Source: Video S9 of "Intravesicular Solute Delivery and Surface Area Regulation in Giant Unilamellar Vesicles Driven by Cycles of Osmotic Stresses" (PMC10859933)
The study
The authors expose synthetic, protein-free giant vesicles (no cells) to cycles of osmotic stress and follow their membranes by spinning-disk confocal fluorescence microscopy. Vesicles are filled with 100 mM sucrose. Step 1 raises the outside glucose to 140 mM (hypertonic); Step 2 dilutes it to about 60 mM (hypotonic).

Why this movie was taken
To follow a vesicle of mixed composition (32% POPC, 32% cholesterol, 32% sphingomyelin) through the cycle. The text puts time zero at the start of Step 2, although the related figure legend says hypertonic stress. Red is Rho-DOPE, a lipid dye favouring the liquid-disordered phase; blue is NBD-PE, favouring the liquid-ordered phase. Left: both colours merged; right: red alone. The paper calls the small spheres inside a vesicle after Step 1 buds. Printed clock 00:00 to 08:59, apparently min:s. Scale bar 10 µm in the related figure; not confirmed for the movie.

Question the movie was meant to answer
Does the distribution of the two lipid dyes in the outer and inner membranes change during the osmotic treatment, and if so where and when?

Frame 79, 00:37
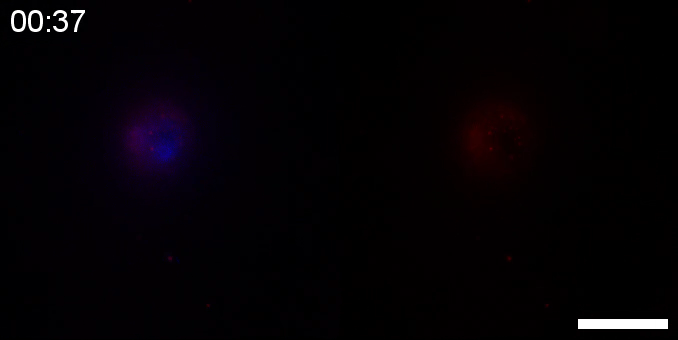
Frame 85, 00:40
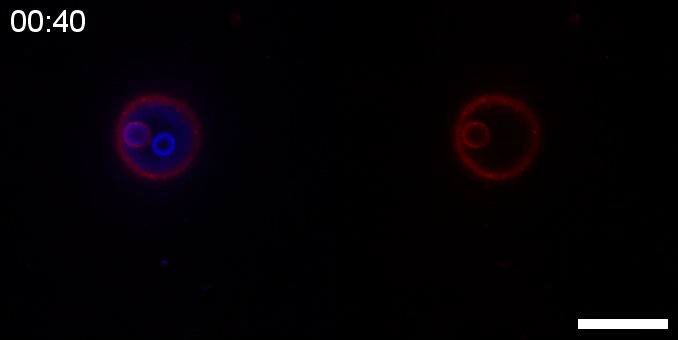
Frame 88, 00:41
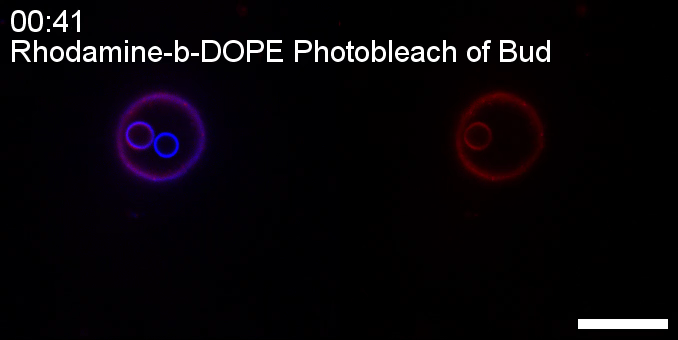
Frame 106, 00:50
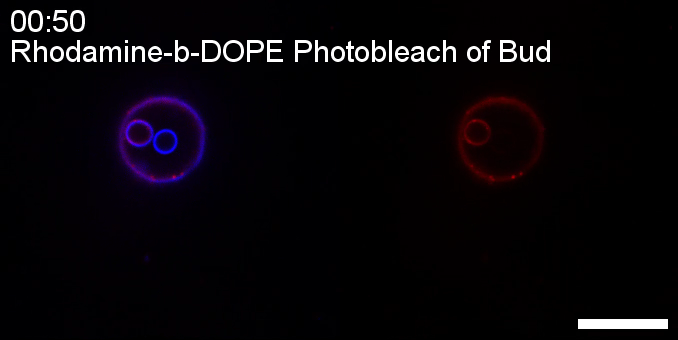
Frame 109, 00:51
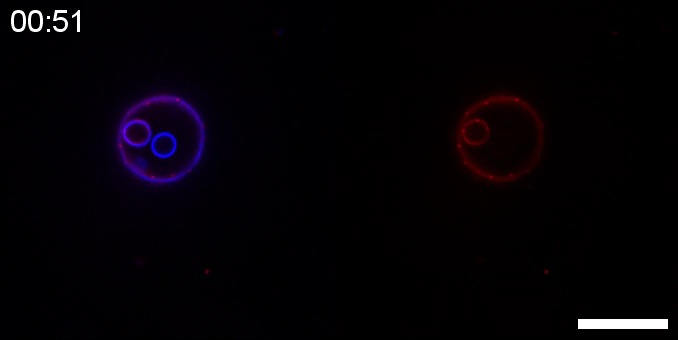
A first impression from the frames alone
Rho-DOPE spots appear on the outer membrane within seconds of the bleaching pulse. Seen: the rim is almost spot-free before the pulse, has a few spots at 00:41 and more by 00:50, and later loses much of its continuous Rho-DOPE outline while NBD-PE stays continuous. Known: lipid peroxidation can promote phase separation, and so can osmotic tension. Inference: the pulse may have pushed a near-critical mixture across its boundary. Another movie of this study without a bleaching caption reportedly sorts much later, so light may set the timing rather than be required. If so, bleaching used to test connectivity perturbs the membrane being tested.

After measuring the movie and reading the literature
Spots appear right after bleaching flash, without dilution
In the one mixed-lipid vesicle filmed, a laser flash meant to bleach the dye on one small bud was followed within about a second and a half by dye-rich spots over the outer membrane, which became clear lipid domains over minutes, although the legend for this movie lists no dilution step.

The decisive tests cannot be run from these files: unpulsed vesicles in the same chamber, a dose series and an oxygen scavenger. Cause and mechanism are therefore inferred from one vesicle.

What is seen: for 36 s both dyes lie evenly on the mother membrane. The bleach falls between frames 76 and 79, earlier than the caption. At the next kept frame, at most about 1.4 s later, red points surround the bleached zone. Peaks more than 25 grey levels above the rim number 4 in 26 frames before and 17 in 7 frames after; 88 of 93 spots pasted onto pre-pulse rims were recovered, so the bright rim did not hide them. Contrast then climbs for minutes.

Whether the first points are already lipid domains is not shown. NBD-PE is undiminished there (-0.7 +/- 3.5%), dips by 8.5%, returns to -1.7%, and falls steadily only after about 3-4 minutes, reaching -17%, when the dyes become anticorrelated (-0.59). The late patches are phase domains; that the early points are their seeds is an inference from continuity.

Controls agree but are imperfect. POPC vesicles S6 and S8 formed no domains after bleaching, yet S8's mother rim lost little red at the pulse and S6's automatic count rose through bad fits, leaving only inspection by eye. The ternary S9 mother, imaged without a pulse, stayed uniform for about 11 minutes, although in another bath.

Fig S6 matches this vesicle, and the file order and legend make the movie Video S7: 140 mM glucose, no dilution. The supplied assumption of Video S9 is probably wrong. The first reader proposed that light might only set the timing; in this vesicle demixing seems to need no dilution. The vesicle looks larger in sharp late frames, probably a change of plane, but swelling is not excluded.

The paper prints the outcome in Fig S6 without comment, while its text calls Step 1 membranes uniform. The reported bud recovery is not overturned.

The hazard is known: the same laboratory's 2014 paper on this mixture warned that intense light oxidises lipids, citing Ayuyan and Cohen, and photosensitised peroxidation can act in seconds. Oxidation is the likeliest agent; light-induced tension and dye damage remain open.

Judgement: the observation is confirmed in 1 of 1 vesicle, light triggering is likely (about 70%), and it is a new instance of a known artefact. It matters because it weakens the inference that the second osmotic step is required. Deciding test: ternary Step 1 vesicles, pulsed and unpulsed side by side.

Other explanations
Hypotonic tension: 8%. For: drives demixing in this mixture; late radius 46-48. Against: Video S7/Fig S6 are legended Step 1 without dilution; no radius rise at onset. The bath is not visible in the movie.
Photodamage aggregates, or light-induced tension, for the early spots: 10%. For: no early NBD deficit. Against: spots grow into lens-like NBD-excluding patches.
Spontaneous demixing, or cumulative imaging light, crossing threshold at about 37 s by chance: 7%. For: no unpulsed sibling; NBD exclusion itself comes minutes later. Against: red flat for 25 s before; S9 took about 11 min, although it was a different vesicle in a different bath.
Pre-existing or adhering particles: 4%. For: particles drift by, and one spot in both colours is inside at frames 73-76. Against: spike-in test, rising contrast, late NBD gaps.
Noise, compression, display scaling: 1%.

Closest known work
Nearest opened: PMC4197780 (passages), same laboratory, POPC:SM:Ch 1:1:1 with Rho-DPPE. It states that intense continuous light can oxidise lipids, citing Ayuyan and Cohen 2006, or create tension, and controls with low-dose imaging. Same: mixture and recognised light risk. Differs: hypotonic bath, no bleaching pulse. Left as new: an instance where a FRAP pulse is followed at once by spots and later domains in a vesicle legended as hypertonic only, 1 of 1.
PMC8323123 (passages): Ce6 photosensitiser, peroxidation within seconds in deflated vesicles. Differs: added sensitiser, fission rather than demixing.
PMC1557570 (Ayuyan and Cohen, 'Lipid peroxides promote large rafts: effects of excitation of probes in fluorescence microscopy'): not opened, known from the citation; by its title it covers the general mechanism, so novelty cannot be claimed for that.
PMC11503488 (abstract only): excited rhodamines form singlet oxygen in cells.

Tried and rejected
Masking by the brighter rim: rejected (88/93 spike-ins). NBD exclusion at the first spots: tested, not found. Relative >1.3x cut: biased towards dim rims, so absolute and noise-based counts lead. S6 automatic counts: went against the reading (rose after the bleach); attributed to circle fits jumping to buds (radius 43 to 34) but not re-measured. S9 late red-blue correlations range from -0.37 to +0.56, so that measure failed to show domains plainly visible there, at poor late fits; it is weak evidence by itself. Summed intensities at frames 88-106 include caption pixels. Nine literature searches did not return Ayuyan and Cohen.

